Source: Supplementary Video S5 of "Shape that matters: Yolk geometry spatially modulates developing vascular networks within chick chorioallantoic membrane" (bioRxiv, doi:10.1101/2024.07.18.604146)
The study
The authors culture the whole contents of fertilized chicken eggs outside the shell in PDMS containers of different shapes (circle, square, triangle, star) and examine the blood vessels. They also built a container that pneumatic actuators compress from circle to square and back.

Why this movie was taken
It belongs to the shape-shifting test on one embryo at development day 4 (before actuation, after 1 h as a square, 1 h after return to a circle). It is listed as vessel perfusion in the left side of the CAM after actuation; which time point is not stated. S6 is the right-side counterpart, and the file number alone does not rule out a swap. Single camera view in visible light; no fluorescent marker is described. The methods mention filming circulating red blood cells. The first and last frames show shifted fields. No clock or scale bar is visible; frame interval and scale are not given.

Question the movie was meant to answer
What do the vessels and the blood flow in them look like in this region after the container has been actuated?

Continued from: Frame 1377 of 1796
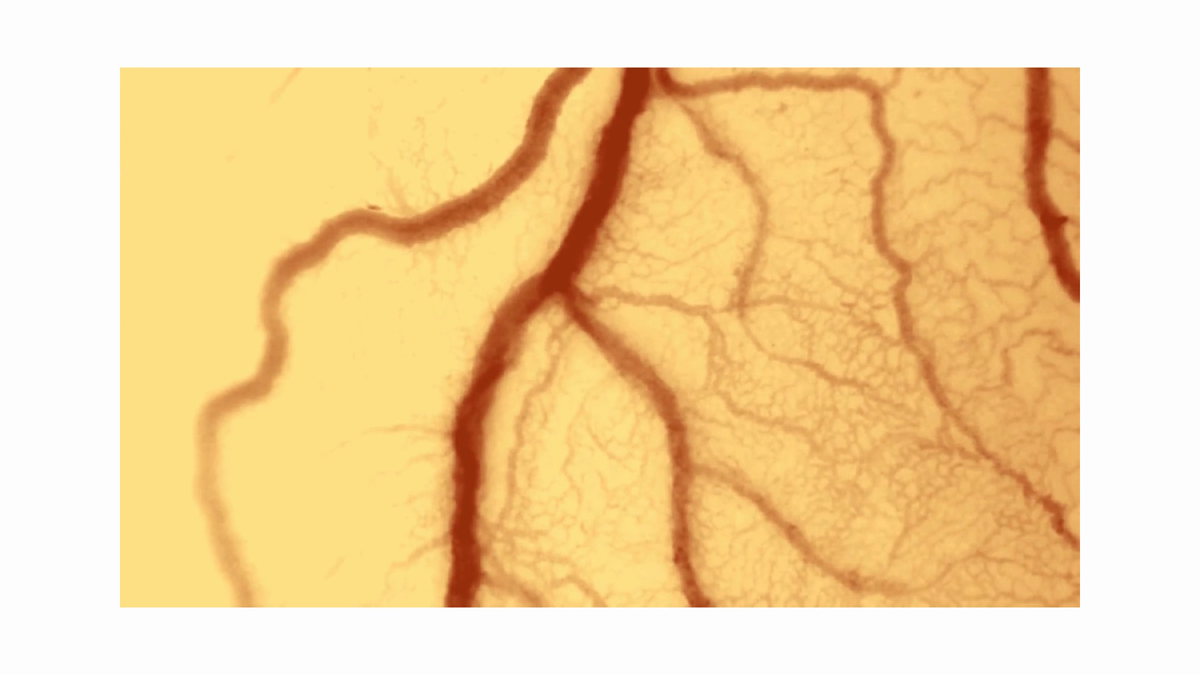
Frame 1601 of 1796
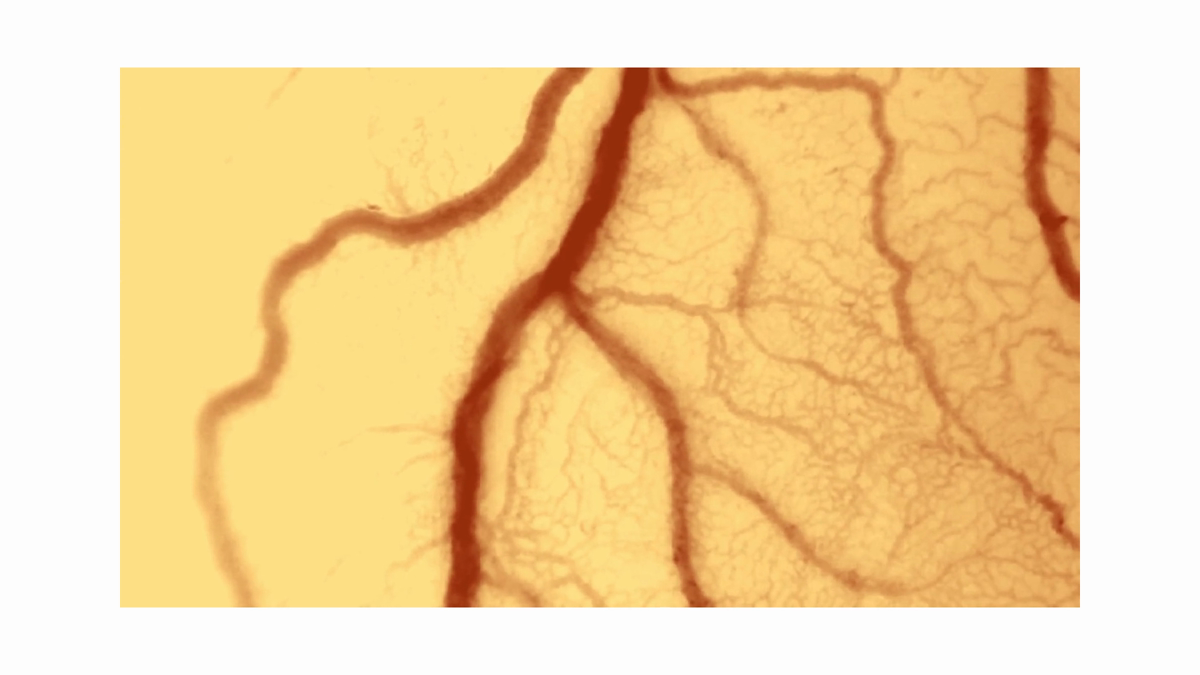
The vascular bed stays in steady, pulsatile flow, with no visible spasm, draining or leakage. The trunk, both daughters, the winding branch and the honeycomb plexus keep their calibre and blood content, and veins and arteries keep their directions. What differs from frame to frame is the beat itself, brief flicker in sharpness and a very slight drift of the whole bed.

The beat shapes the two sides of the circulation differently. Over the whole steady stretch so far, arterial blood slows first and venous blood slightly later within each cycle. A delay is expected if the pulse reaches the veins only after passing the plexus, where small vessels damp it; yet venous speed still rises and falls, so the damping is incomplete.

The slender vessel carries a small dark knob just before it crosses the faint vessel, and this knob stays the same size. It could be a tiny side loop or a twig seen end-on, or a sprout, but no growth is seen. The pale-to-dark border in the broad daughter again holds its place, as an artery and vein overlapping there would predict.

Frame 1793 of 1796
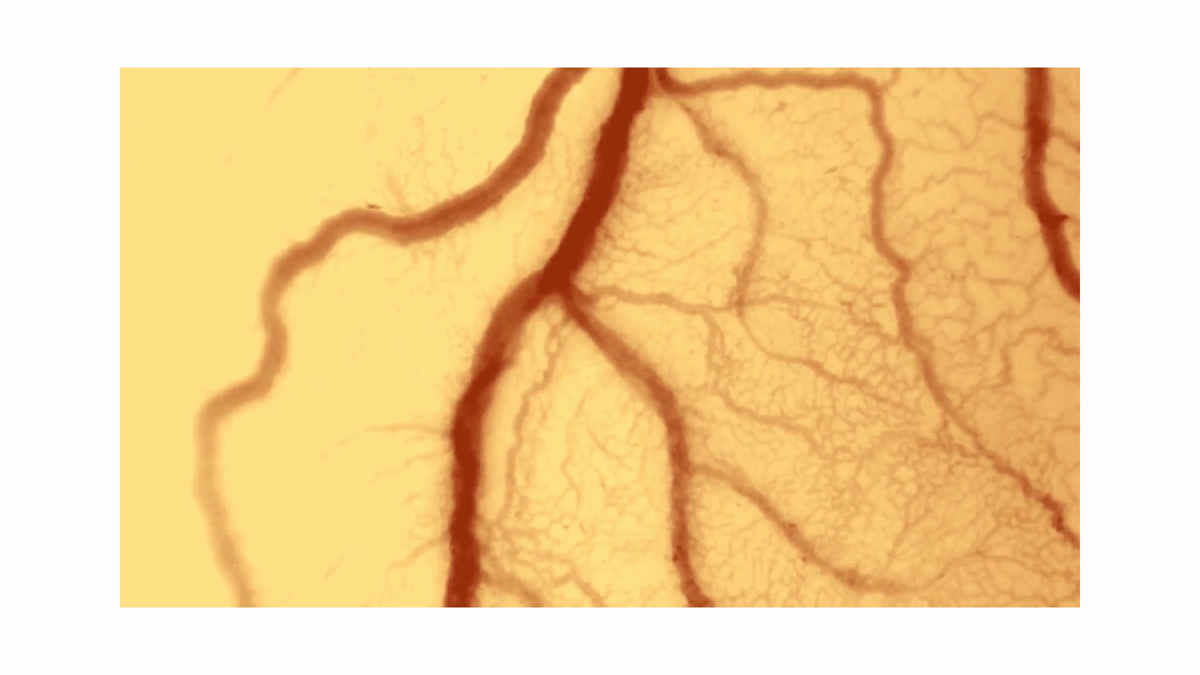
The vascular bed ends the movie in the same steady, pulsatile flow, with no delayed spasm, draining or leakage. The trunk, both daughters, the winding branch and the capillary plexus keep their calibre and blood content, and every readable vessel keeps its direction of flow. The knob on the slender vessel neither grows nor shrinks, so a fixed bend or twig seen end-on is likelier than an active sprout, though the elapsed time may be too short for sprouting to show.

The changing dark grain in the narrower daughter's side branch and the second large vessel is mainly red cells passing: it shifts consistently away from the trunk's wide end, where random image noise would have no direction.

After actuation, then, this region keeps an open network that is actively perfused, from arteries through the plexus to veins. The trunk is probably an artery and vein running together; its own core is too dark to show which way its blood moves. Absolute speed and heart rate cannot be given without a time scale, and without a matching pre-actuation view, changes in flow or subtler remodelling cannot be judged.

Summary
The chick's extraembryonic circulation carries red blood cells from arteries through a fine plexus, where exchange occurs, and back to the heart through veins. Haemoglobin provides the contrast. In frames 1–41 a trunk, its branches and a second large vessel contain blood, and the grain in the blood already moves in several of them. Repositioning around frames 43–60 and 163–268 moves the whole network together, exposing the lower fork and the winding branch without visible stretching or kinking. The view is soft until about frame 490 and blood movement cannot be followed; then refocusing reveals a dense capillary plexus on unchanged courses. Brightening hides this plexus at frames 697–705, thinnest blood columns first, and it is back by frame 929, so these losses are optical, not failed perfusion. The same brightening shows two strands crossing inside the trunk and broad daughter. From then on calibre stays constant within a few per cent, while blood keeps flowing in a fixed pattern that pulses about every 37 frames. Frame timing is unknown, so how long this lasted cannot be stated.

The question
The movie answers it well for this region. After actuation the network is open from large vessels to capillaries, with no widespread collapse, kinking, leak or loss of small vessels, and it is perfused. Blood in the winding branch, angled side branch, companion and faint lower-fork vessel moves toward the trunk or its lower fork, so these are veins. Blood in the second large vessel, slender branch and narrower daughter's side branch moves away from the trunk's wide end, so these are arteries; between them blood crosses the mesh from the second large vessel into the angled branch. Directions are clearest in frames 500–690 and 743–1795 and agree in frames 1–37. Flow in the trunk's core is too dark to read. Absolute speed and heart rate need a time scale, and the movie cannot show what actuation changed, because it has no matching earlier view and its time point is unstated.

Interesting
1. Both daughters carry opposite streams side by side, and dark diagonals cross the trunk and broad daughter (frames 697–705, 743–1795). The trunk is probably an artery and vein stacked together, and the clear gap at its upper fork (frames 1–165) may be a space between such crossing vessels. In the CAM, arteries and veins generally avoid each other by interdigitating [PMC6303259], so this stacking may be a yolk sac feature, or may differ with vessel size. Confidence is fairly high for opposite streams, moderate for the trunk. Optical sections with artery and vein markers (ephrinB2, EphB4) would decide.

2. The bed is nudged about every 37 frames, and blood speed varies at least twofold in arteries and clearly in veins, with arteries slowing slightly before veins (frames 743–1795). This is probably the heartbeat, delayed and incompletely damped by the plexus. Confidence is high for the rhythm and moderate for the delay. High-speed imaging with a time scale and a simultaneous view of the heart would test it.

3. The capillary plexus is a tight honeycomb beyond the narrower daughter but has coarser, winding channels toward the second large vessel (frames 929–1793). The textures differ clearly; that they reflect different stages of flow-driven remodelling is a guess. Mapping flow in the same areas over hours, before and after actuation, would test it.

